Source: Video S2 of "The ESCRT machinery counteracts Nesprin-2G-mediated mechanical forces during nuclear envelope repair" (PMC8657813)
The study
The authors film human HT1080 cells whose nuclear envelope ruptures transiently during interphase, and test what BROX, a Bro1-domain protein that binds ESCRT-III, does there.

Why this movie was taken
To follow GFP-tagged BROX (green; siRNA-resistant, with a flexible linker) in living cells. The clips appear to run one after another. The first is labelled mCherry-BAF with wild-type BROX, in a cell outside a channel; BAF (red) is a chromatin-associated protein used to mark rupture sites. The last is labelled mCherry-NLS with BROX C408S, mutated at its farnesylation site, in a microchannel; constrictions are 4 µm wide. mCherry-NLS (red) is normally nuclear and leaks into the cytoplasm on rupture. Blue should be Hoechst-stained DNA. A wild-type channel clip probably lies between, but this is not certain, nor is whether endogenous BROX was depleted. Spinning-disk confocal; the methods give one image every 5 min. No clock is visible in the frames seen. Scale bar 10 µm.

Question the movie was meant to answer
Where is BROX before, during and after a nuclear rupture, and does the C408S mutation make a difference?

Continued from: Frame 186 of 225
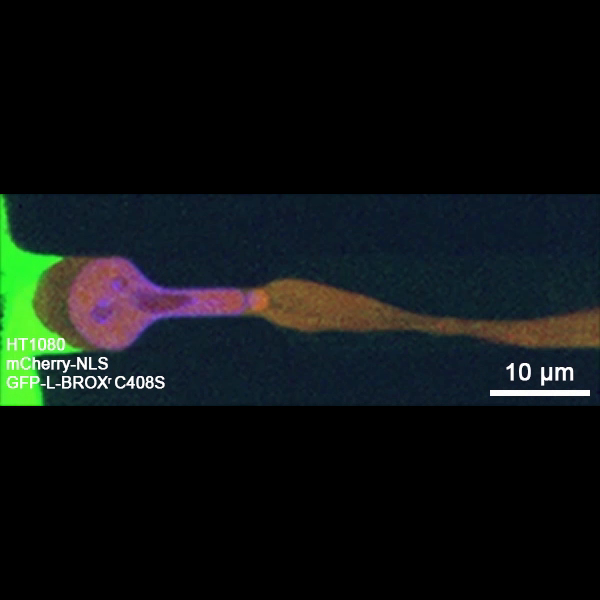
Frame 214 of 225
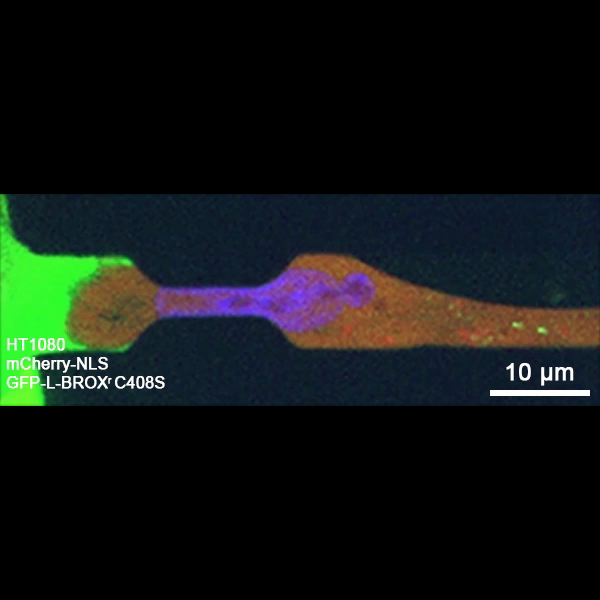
The C408S nucleus has passed most of its length through the gap while leaking and partly resealing again and again, with no wild-type-like gathering of mutant BROX. The bleb at the leading tip emptied and refilled with NLS at least six times in about an hour and a half at the stated imaging rate, and NLS in the nucleus dipped each time. This looks like membrane that closes briefly over one weak patch and bursts as pressure returns. After the last large collapse NLS stayed low, so lasting repair is not evident.

A Hoechst-containing knob, probably herniated chromatin, replaced the bleb and grew to about 3 µm. The large nucleolus meanwhile moved through the neck, and the knob took on a core poorer in NLS than the cytoplasm, ringed by Hoechst and joined to that nucleolus by a strand, so nucleolar material probably entered the hernia. C408S formed no ring there. A faint spot inside the knob in two images was about as bright as the cytoplasm, far weaker than wild-type foci; weak recruitment cannot be excluded. This strengthens the case for the farnesyl anchor.

The rear body then emptied and the front widened beyond the exit. A leaking nucleus probably offers less resistance to actomyosin force. New puncta well ahead of the nucleus are probably vesicles or aggregates.

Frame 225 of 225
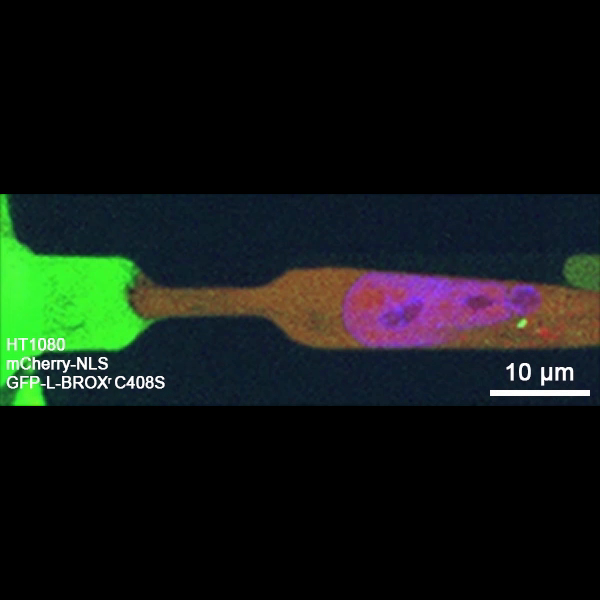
The confined C408S nucleus has cleared the constriction and is now refilling, so its envelope is probably largely resealed despite no visible recruitment of mutant BROX. Its rear slipped out of the neck about 15 min into this interval at the stated imaging rate, and the nucleus recoiled into an oval about 17 µm long. mCherry-NLS had begun to creep up shortly before and then rose for about 40 min, probably because importins now outpace any remaining leak, but it is still far below its level before the first tear. Escape from the squeeze may have helped by lowering tension on the hole, though it cannot explain the first part of the rise.

The herniated knob persists at the leading tip and looks poorer in NLS than the main nucleus. Its core still resembles the nucleolar material that seemed to enter it, and nucleoli exclude NLS here, so low signal alone does not show that the knob is unsealed or cut off. One C408S punctum lies about 1 µm from it, but similar puncta lay ahead and the nucleus advanced toward them, so a vesicle or aggregate remains likelier than a repair site.

The cell's tail retracted toward the neck as a bright neighbour followed, consistent with continuing migration. Together, the clips support farnesyl-dependent recruitment, while endogenous BROX or ESCRT-III could explain repair.

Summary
The nuclear envelope keeps chromatin and imported proteins apart from cytoplasm. When it tears, mCherry-NLS spills out, BAF binds exposed chromatin, and repair proteins gather until importins can refill the nucleus. Times assume one 5-min image per movie frame.

In the first cell, diffuse BAF and wild-type BROX (frame 7) formed a shared plaque by frame 35. BROX had left by frame 63, while BAF remained to the end, frame 75. The second cell leaked repeatedly at two weak spots (frames 82–93, about 55 min), each bulging before it burst, and BROX returned at each breach. The unconfined C408S cell leaked abruptly between frames 100 and 109, at a tip that had just bulged, then refilled by 115 without a mutant focus.

In channels, the wild-type nucleus tore at its leading tip between frames 122 and 150. BROX ringed a hernia for 10–15 min, left, returned once as the nucleus slipped through, and left again before NLS recovered. The C408S nucleus held for roughly two hours, leaked by frame 186, emptied and refilled its tip bleb at least six times by 214, then partly refilled by 225 with no clear BROX recruitment.

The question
The movie answers this partly: wild-type localization is clear, the mutant comparison is suggestive. Before rupture, wild-type BROX is diffuse in the cytoplasm (frames 7, 122). During rupture it gathers at the BAF plaque (by frame 35), at foci and hernia rings in the second cell (82–93), and twice at the confined nucleus's tip (122–150). Afterwards it disperses, before BAF and before NLS fully returns (63, 93, 150).

C408S forms no comparable focus through clear leaks (100–109, 186–214), supporting a need for farnesylation; one faint spot in the confined knob was about as bright as the cytoplasm. However, the movie shows only three wild-type and two mutant cells, and brief or out-of-focus visits could be missed. Refilling (115, 225) does not show that BROX is dispensable, because endogenous BROX may remain. The authors report elsewhere in the study that BROX recruitment needs CHMP7, while the ESCRT-III protein CHMP4B is recruited without BROX, so ESCRT-III could still act in mutant cells.

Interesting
First, blebs and leaks alternate. In the second cell and both C408S cells, an NLS-filled, chromatin-poor bleb or tip preceded a leak, and NLS-filled blebs formed again as nuclei refilled. Resealed membrane may stay weak until the lamina is rebuilt, so refilling may reload the same patch. The confined C408S bleb collapsed more often than the wild-type tip, but with one cell each and different transit times this may mean nothing. The cycle is clear; its cause is uncertain. Imaging lamins, blocking import, and counting cycles in BROX-depleted, rescued cells would test it.

Second, BROX stayed roughly two hours on the 9 µm plaque but at most 15 min at the small hernias. Larger holes may take longer to close and hold BROX until then. Confidence is low, because the clips carry no clock and the plaque is a single case. Laser wounds of graded size, with a leakage reporter, would test it.

Third, both confined nuclei advanced mainly after leaking. The C408S outline shrank at the tear, but the wild-type outline did not, so volume release is at best part of the explanation and stronger pulling could cause both. Confidence is low. Tracking nuclear volume, leakage and myosin activity together, or triggering rupture by laser mid-passage, would test this.

